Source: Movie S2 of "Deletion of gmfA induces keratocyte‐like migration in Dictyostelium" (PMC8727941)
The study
The authors knocked out gmfA, the only Dictyostelium gene for glia maturation factor (GMF), by homologous recombination. GMF is a small protein of the ADF/cofilin family, known from other work to inactivate the Arp2/3 complex, which nucleates and branches actin filaments. They compare the knockout cells with wild-type (AX2) cells in growth, division, migration, adhesion and development.

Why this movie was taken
It is the mutant half of a pair; Movie S1 shows wild-type cells. Live gmfA-null Dictyostelium discoideum cells move on a surface. The picture is a single grey panel that looks like phase contrast, with many cells in the field and no fluorescent marker. No clock, scale bar or label is printed. The paper mentions 30-min movies for scoring cells and this file has 30 frames, but the frame interval is not stated. Whether the cells are vegetative or starved (pre-aggregation) is also not stated.

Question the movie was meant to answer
What shapes do cells lacking gmfA take, and how do they move and change shape over time?

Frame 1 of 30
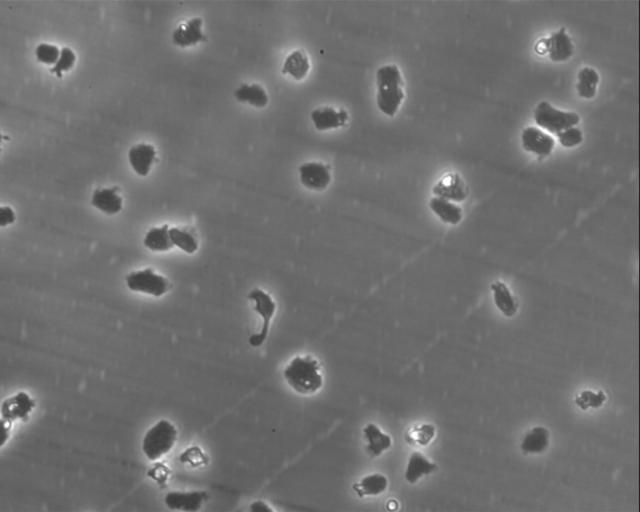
These are single gmfA-null Dictyostelium amoebae crawling on a surface. An amoeba moves by assembling actin at its front: Arp2/3 nucleates branches on existing filaments, and the growing network pushes out a pseudopod or a macropinocytic cup, while myosin II contracts the rear. Branches must also be taken apart so that the network can turn over. In other systems GMF does this by binding Arp2/3, detaching branches and, at higher concentrations, blocking new nucleation [PMC8318000]. Without it, branched actin might persist too long, so the movie tests whether protrusions become more numerous, broader, longer-lived or poorly coordinated.

At the start most cells are broadly spread and phase-dark: compact ovals or short rods with short knobs and spikes on parts of their edges. Wild-type cells in the companion movie are nearly all thicker, brighter and drawn into branching pseudopods, so the mutants look unusually flat and simple in outline. One cell is drawn out into a thin neck ending in a small bulb, which could be a tail slow to release or a late, unequal division; later frames should decide. Several cells touch in pairs or a trio, either as recent daughters or chance contacts. A few small, bright cells are probably thicker or less spread. Cell size varies widely, which might reflect uneven division, but one frame cannot show that. The cells form no streams, so they are not visibly aggregating, though early starvation remains possible.

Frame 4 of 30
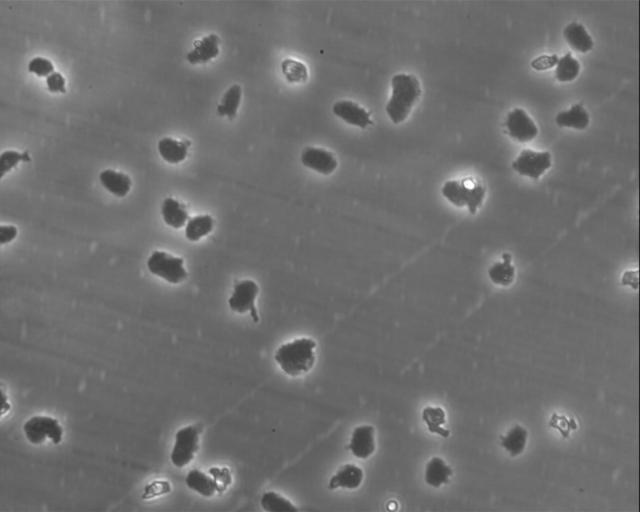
The gmfA-null amoebae are already gliding steadily, and many of the flat, elongated ones move sideways to their long axis rather than end-first. Most advance by half to two-thirds of a body length over these three frames, while small spikes and knobs come and go around their margins. The large central cell remodels its ragged edge and still moves on by about half its length, keeping one heading. An oval lying across its path suggests that actin assembly is spread along a broad front instead of being focused in one pseudopod.

The necked cell is an exception: it is completing a slow rear retraction, which argues against the late division raised earlier. Its bulb stays almost fixed while the body moves off and the neck thins; the bulb then comes away and shortens into a stubby tail. This fits a lingering adhesion that yields to tension, probably from myosin II and forward traction. One such cell cannot show that losing GMF strengthens adhesion.

The former trio has opened up, whereas another pair now overlaps, showing that contacts are changeable. One paired cell turns bright and then dark again, so brightness probably reflects reversible thickening or partial detachment.

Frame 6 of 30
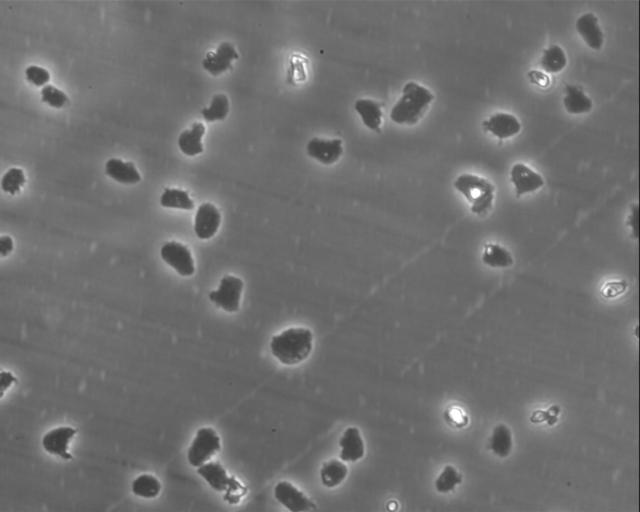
The gmfA-null amoebae withdraw extensions and reshape their fronts while keeping their headings. The thin tail of one cell is gone within a single frame, and the bulb of another has merged into a compact body; myosin II contraction, with loss of adhesion, probably drives both. The large central cell goes from ragged to nearly smooth while advancing about a third of its length. Its marginal actin therefore still turns over, presumably by cofilin and other routes that do not need GMF.

In one cell at the lower left, a notch opens into a crescent whose two horns point the way it is going. It covers more than half its length in two frames, faster than most neighbours, so the horns do not stall it. This could be a broad front that has stopped growing in the middle, two pseudopods side by side, or a macropinocytic cup; no closure is visible.

One bright, angular cell becomes dark and rounded, while another contracts and brightens, which supports reversible changes in spreading and thickness. Contacts also form and loosen without streams.

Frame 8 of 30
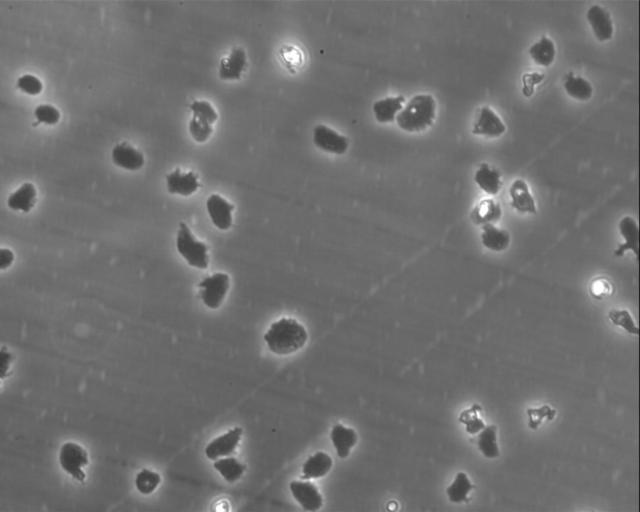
The gmfA-null amoebae keep travelling on straight courses although their edges switch quickly between smooth and spiky, so the small protrusions do not steer them much. Most elongated flat cells now advance broadside, each covering about half a body length in two frames. A cell in the left cluster sharpens a row of spikes along its advancing edge, and its smooth oval neighbour becomes ragged and pointed. The large central cell, nearly smooth last time, is fringed with knobs again as it moves on. The finest spikes may be filopodia, which in Dictyostelium can be driven by the formin dDia2 and need VASP [PMC5800805, PMC8352590]; phase contrast cannot show which nucleator built them.

The crescent cell loses its two-horned shape: the notch shrinks and one projection remains on its leading side. Its heading barely changes, so the horns look more like unevenness along one front than rival pseudopods pulling different ways, though a cup is not excluded.

Contacts remain changeable. The small left pair separates, and two cells above the cluster overlap without evidence of fusion. In the right group an overlapping dark and bright pair parts rather than divides, while a second dark cell arrives against the bright one from the other side. Bright cells round up or flatten independently, again suggesting changing thickness and adhesion.

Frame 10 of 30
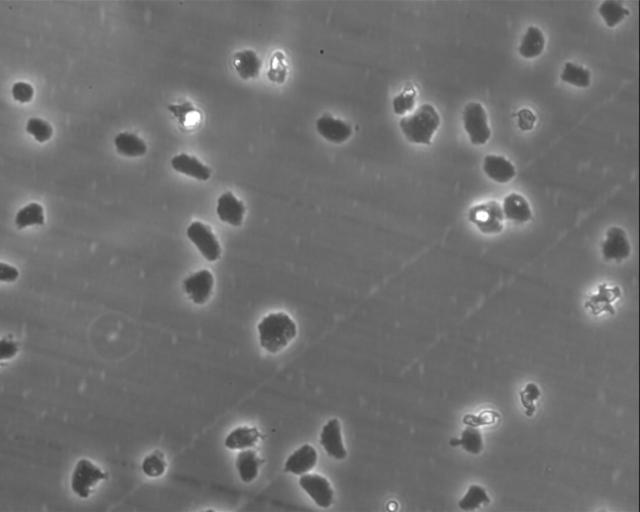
Several gmfA-null amoebae trade a ragged outline for a smooth, elongated one without stopping, and nearly all elongated flat cells now travel sideways to their long axis. In the left cluster, the cell that carried a row of spikes becomes a smooth rod within two frames and its ragged neighbour a smooth oval; the cell at the right edge withdraws its forked tail. Broadside gliding resembles the fan-shaped, keratocyte-like mode known in other Dictyostelium mutants such as amiB-null [PMC9563996]. There an actin wave fills much of the attached membrane, and such a wide front would explain this motion; nothing here shows the actin itself.

The crescent cell's single projection gives way to short points, again on its leading side, and its course stays the same.

Thickness also varies between touching cells. In the overlapping pair above the cluster, one rounds into a very bright sphere while its partner stays flat, probably by partial detachment. In the right group, the dark newcomer slips into the outline of the bright cell, which fits stacking. At the right edge two separate bright cells meet and become one lobed outline, probably also a stack. At the lower right, two cells overlap, then part.

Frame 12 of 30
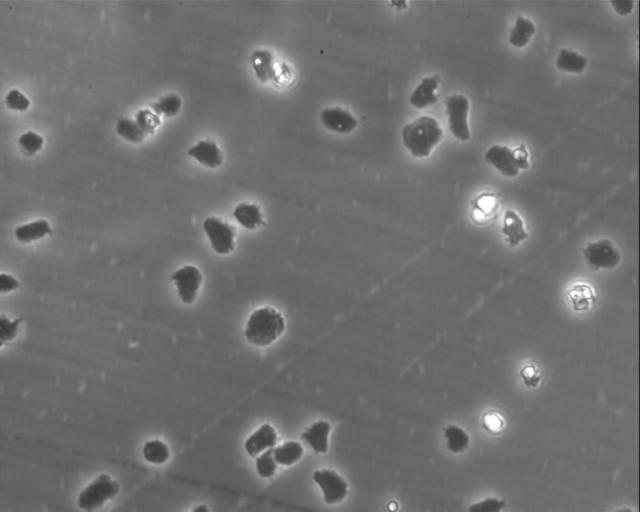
The smooth rods in the left cluster resume protruding within a frame, mostly on the side they advance toward, and still move broadside. One sprouts spikes along its forward flank and becomes a ragged triangle; the next roughens its broad leading side, and the cell below turns leading spikes into one hook. These gmfA-null cells therefore keep clear front-rear polarity across their short axis, probably with actin assembly along the whole leading flank. They cover about half a body length in two frames, as fast as before, so the edge changes do not interrupt the glide.

The crescent cell loses its points and becomes oblong, and it too now lies across its path.

Spreading remains reversible. The bright sphere above the cluster dims and turns ruffled while its flat partner moves off, and another cell arrives on the other side. At the lower right, a drawn-out bright cell contracts into a sphere as its neighbour withdraws a knob and separates; no cleavage furrow suggests mitosis. At the right edge the two bright cells that met now share one very bright, rounded outline, as stacked cells would.

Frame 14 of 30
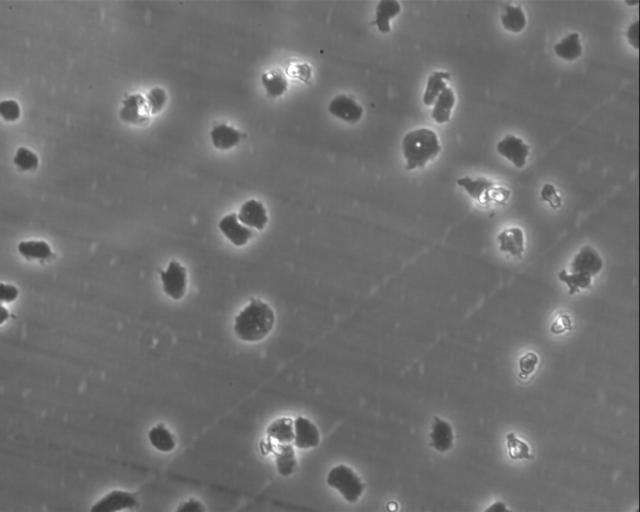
Two gmfA-null amoebae at the right come apart after riding on one another; this is not a division. The bright, rounded body there was formed when two separate cells met, and it now gives back two similar-sized bodies, touching end to end before they part. One flattens, darkens and sends out ragged protrusions beside a larger cell, while the other stays compact and bright. No cleavage furrow appears. In the nearby right group, a dark cell likewise slides out from under a bright one, still touching it by one end.

The bright sphere at the lower right spreads again into one angular, horned cell, so its rounding was not a division either, and its cortex could quickly rebuild protrusions.

Contacts increase elsewhere: the central pair presses together along a flat border, two cells near the top overlap, and a fourth joins the bottom trio, where one cell seems to slip across its neighbours. No streams form, so chance collision between steadily moving cells is probably enough.

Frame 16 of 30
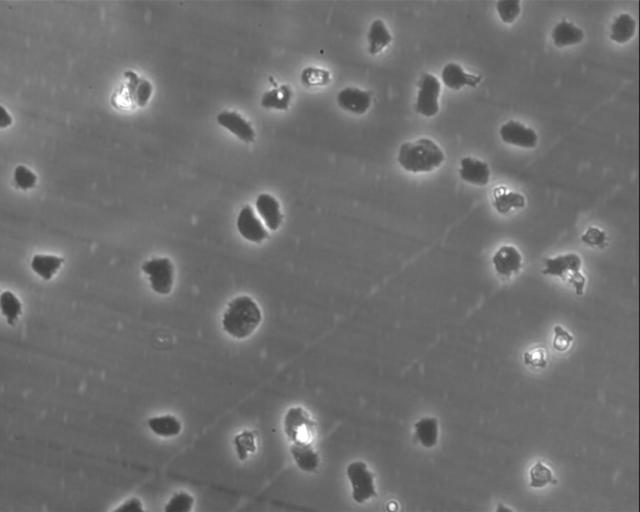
Two neighbouring gmfA-null amoebae, the central pair, travel side by side in the same direction, each elongated across the shared path. A straight gap opens along their flat border without either leaving the other. Both facing edges look smooth and most fine spikes lie on the outer sides; contact may locally suppress protrusion, although crowding, or the bright phase halo that fills the gap, could hide fine spikes.

The compact cell above the central pair stretches into a rod and glides broadside, spikes along its leading flank, as most elongated flat cells do in this interval. One small bright cell instead travels about two body lengths, so thin-edged gliders and thick, bright cells may be moving in different ways.

Two cells near the top part; one keeps a narrow tail, and another nearby is left with a thin stalk behind it, probably cortex still held to the surface. Two small bright cells at the right round into spheres and regrow knobs one frame later. So fast a reversal fits brief cortical contraction with weakened adhesion, and neither divides. In the bottom cluster, a small cell leaves and two others appear to overlap.

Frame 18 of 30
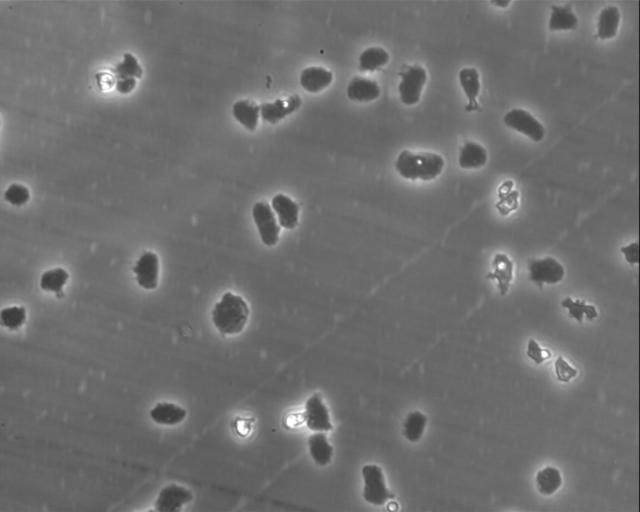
The gmfA-null amoebae are spreading back onto the surface and sorting out their overlaps, so bright cells are not permanently detached or dying. One bright cell near the top becomes dark and flat within a frame, and the horned cell at the lower right darkens over two, probably by renewing substrate adhesion. In the bottom cluster a bright cell moves off a dark partner, confirming that they were stacked. A small ragged cell at the right likewise leaves its larger neighbour, which rounds out.

The central pair closes much of its gap again while both cells keep moving the same way, mostly broadside. Their facing edges still carry few spikes, which could reflect contact or crowding.

The vacuole-bearing cell near the top moves away from its narrow stalk, which stays behind. The spot was bare before cells reached it, so this is probably a strip of the cell torn off where its tail adhered, rather than debris it crawled past. The cell then meets the former rod, which has shortened. Another cell's forked tail swings around its body, so that projection is not firmly anchored.

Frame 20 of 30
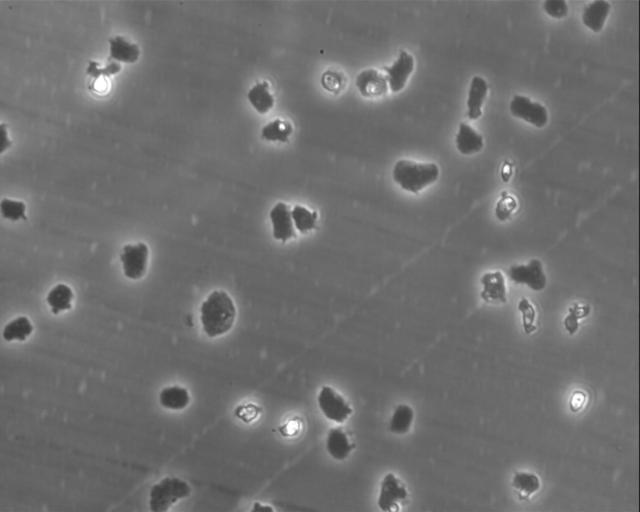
Two gmfA-null amoebae near the top lose their flat, dark appearance within a frame or two, so even well-spread cells can thicken quickly. One dark oval becomes small, round and bright; cortical contraction with reduced adhesion would explain this, though phase contrast reports thickness, not grip. Beside it, one of two touching cells slides over its partner and ends up as a bright, rounded body on top, so overlapping cells still slip freely.

To their right, a cell with a narrow, forked end fills that end out and moves toward it, so a thin projection does not reliably mark the rear. The neighbour beyond it extends a point and creeps up to meet it. Chance or mutual attraction could explain one such encounter, and no stream forms.

The central pair, still travelling together, regrows spikes, again mostly away from the shared border, which modestly supports contact-dependent suppression. Meanwhile the bottom bright cell fully leaves its dark partner, and two small bright cells at the right part in opposite directions.

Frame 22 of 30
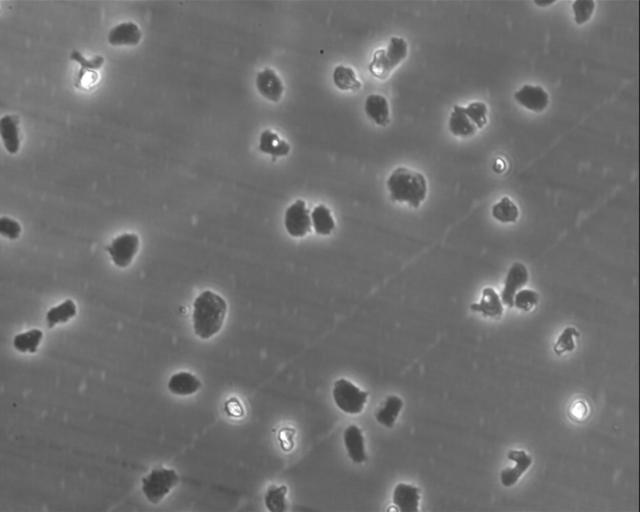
The gmfA-null amoebae switch between rounded and spread states within a frame, so attachment and cortical tension probably change together. Near the top, the cell that had just rounded flattens and turns ragged. At the upper left, a bright rounded body flattens and then rounds again, keeping a forked dark extension; an overlap of two cells is likely, since dark and bright bodies were clustered there before.

The bright body in the top group resolves into a flat, dark cell, which leaves, and an angular bright one lying against the elongated neighbour. This fits separation of the overlap noted earlier; no furrow supports division.

At the lower right, a compact cell stretches, advances modestly, then bends around a deep notch. Split pseudopods or a cup could produce this hook, but no closure is visible.

The large upper-central cell swaps its broad smooth side for a knobbly outline while moving on by about a third of its length, the same pace per frame as smaller cells. The central pair closes, then reopens a narrow gap as it keeps travelling, while a small bright cell darkens as it joins the right-hand pair, again without a stream.

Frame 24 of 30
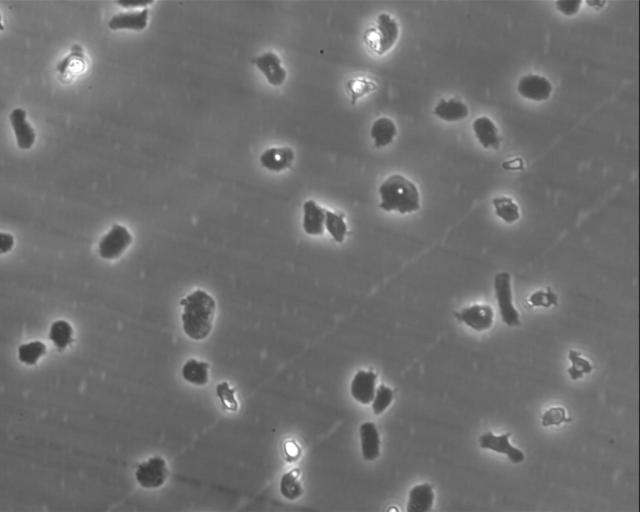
Several gmfA-null amoebae pull apart after short encounters, which suggests weak cell-cell adhesion. In the upper-right pair, one partner first thins and is drawn out, keeping a narrow contact, and both are dark, well-spread and separate a frame later. The right-hand trio also opens up: its middle cell straightens into a rod, one neighbour spreads and darkens, and the other leaves and turns ragged. The central pair is different: it stays close and keeps moving in one direction, so a shared heading can hold two cells together even if they adhere weakly.

The hooked cell at the lower right opens into a three-armed shape, then becomes a broad, ragged end with one blunt arm. Rival pseudopods therefore explain its notch better than a closing cup.

The bright sphere above it flattens and grows points within one frame, so its rounding was only temporary. The large upper-central cell keeps knobs on one side while the opposite edge smooths into a dome, and it moves toward the knobs by about a quarter of its length, which makes the knobby side its front. A bright spot sharpens inside it, possibly a filling vacuole.

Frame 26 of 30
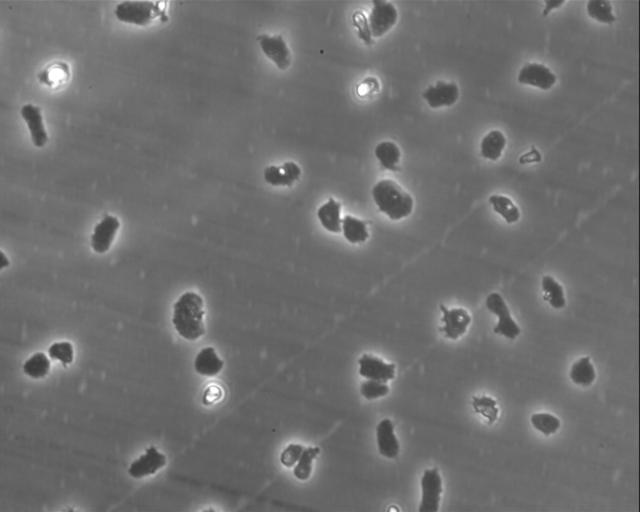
The gmfA-null amoebae gain and lose their spread within a single frame, and this interval shows one cell doing both. The small cell below the large left cell flattens into a dark, spiky star touching its neighbour, then becomes a bright, rounded body still beside it. Cortical tension overcoming weak adhesion could explain that reversal. The bright sphere in the bottom pair instead flattens and settles beside its partner, while at the lower right two pale, ragged cells darken and smooth.

The left cell of the right-hand group advances toward its former point and fans it into several spikes, so that projection was at the front. In the lower-central pair, the smaller cell slides around its partner; their new border stays flat while spikes form elsewhere, which again fits contact suppression or crowding.

The large upper-central cell becomes smooth and its sharp bright spot largely disappears. Contractile vacuole discharge is possible, as is a change in focus, although a neighbour keeps its spot.

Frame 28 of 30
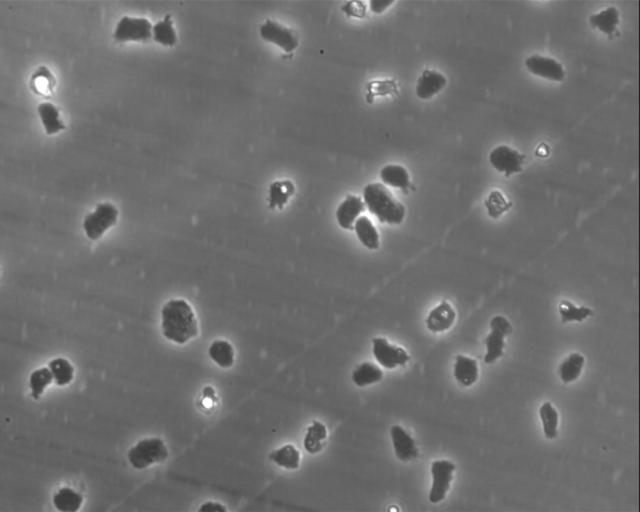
Four gmfA-null amoebae in the centre now gather because their straight courses cross: the central pair keeps its heading into the large cell, which moves toward it, while the small cell above closes in with its spikes on its leading side. Facing edges are mostly smooth and spikes sit largely on outer sides, again fitting contact suppression or crowding. Mutual attraction is possible, but colliding gliders need none, and no stream forms.

Elsewhere spreading keeps changing quickly. A pale, ragged cell below the right-hand group becomes dark and compact within a frame, after moving roughly a body length. The bright cell near the top rounds up, then flattens into an angular, pale shape, and a spindly cell at the upper left spreads beside its neighbour.

At the right, one cell stretches thin with knobbed ends, then shortens into a forked body farther along, so its rear does release. Myosin II contraction probably helps pull it in. The bottom pair separates cleanly, another sign of weak contact.

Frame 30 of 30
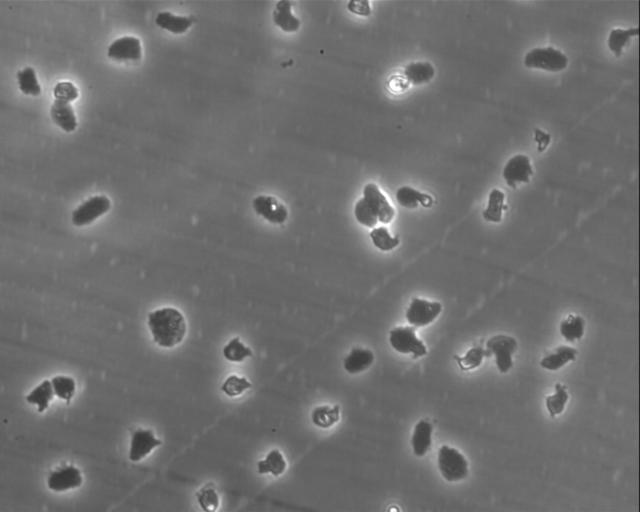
One gmfA-null amoeba leaves the central gathering while three remain in contact, so the group neither grows nor streams, and chance collision explains it better than aggregation. The upper small cell keeps going toward its spiky side, and that end then narrows to a small bulb. The lower cell backs off slightly and hooks, while the other two overlap.

Elsewhere contacts are traded: the lower-central pair parts, and its larger member meets a pale cell that has just spread and darkened. The bright body at the upper left resolves into a dark cell and a small pale one, supporting the suspected overlap, though division is not excluded. At the lower right, a dumbbell-shaped cell shortens into one ragged body, so its neck was not a furrow.

To the end, flat cells protrude, retract and re-spread without GMF, presumably through other actin-disassembly routes and myosin II, and nearly all the elongated ones still glide broadside. In the wild-type movie elongated cells mostly advance end-first and turn more, so what differs most clearly without GMF is how the front is organised: wide and steady instead of narrow and shifting.

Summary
Dictyostelium amoebae crawl by building actin networks, partly through Arp2/3, that push out the front, while myosin II contracts the rear and adhesions form and release. GMF is known from other work to remove Arp2/3 branches. Frame times are unknown, so I give frame numbers. Most gmfA-null cells are flat, compact ovals or rods that glide on nearly straight courses, sideways to their long axis (all intervals). Knobs and spikes come and go along their edges within a frame or two, somewhat more often in front, without changing their headings. One necked cell slowly released its rear (frames 1-6), and another left a strip behind (frames 15-19). A minority of thick, bright cells repeatedly flattened again. An apparent division at frames 12-14 was two cells that had met at frame 9 and then parted. One pair travelled together from about frame 12 to 28. A central gathering then lost one cell by frame 30, and no streams formed. Protrusion and retraction therefore continue without GMF, presumably through cofilin and other disassembly routes.

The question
Largely answered. Cells lacking gmfA are mostly flat ovals and rods, with smooth or ragged edges; forked, three-armed, dumbbell and rounded bright shapes also occur. Flat elongated cells move broadside: the median angle between long axis and motion is 73°, against 21° in the wild-type movie, where cells move end-first. Their paths are straighter: over seven intervals the median ratio of net distance to path length is 0.98, against 0.74. They cover about 1.5 body lengths in that time. The step per frame is similar (about 7 pixels in each), so persistence differs more than speed, if the frame intervals match. Mutant outlines are also larger (median about 480 against 315 pixels), probably because the cells are flatter. One field per genotype, without scale or rescue, cannot prove that GMF loss is the cause.

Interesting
1. The mutants' broadside, persistent gliding resembles the fan-shaped, keratocyte-like mode of other Dictyostelium mutants, in which an actin/PIP3 wave fills much of the attached membrane [PMC9563996]. Slower branch removal might let such a wide front persist. Confidence is high for the motion, low for the mechanism. Image LifeAct, an Arp2/3 reporter, PIP3 and myosin II in mutant, wild-type and rescued cells.

2. Thick, bright mutant cells move more like wild type: mostly end-first (median about 28°) and less straight (0.77). One bright cell flattened by frame 6 and then glided straight to frame 24. GMF loss may bias a switch between two modes rather than create a new one. Confidence is moderate, since few bright cells could be tracked. Follow single cells longer with a front marker and measure how often each genotype switches.

3. One cell stays more than twice the typical area through the movie. It could be multinucleate after failed cytokinesis, or just well spread or late in its cycle. Confidence is low. Stain nuclei, measure cell volume, and follow divisions with a histone reporter in adherent and suspension cultures.

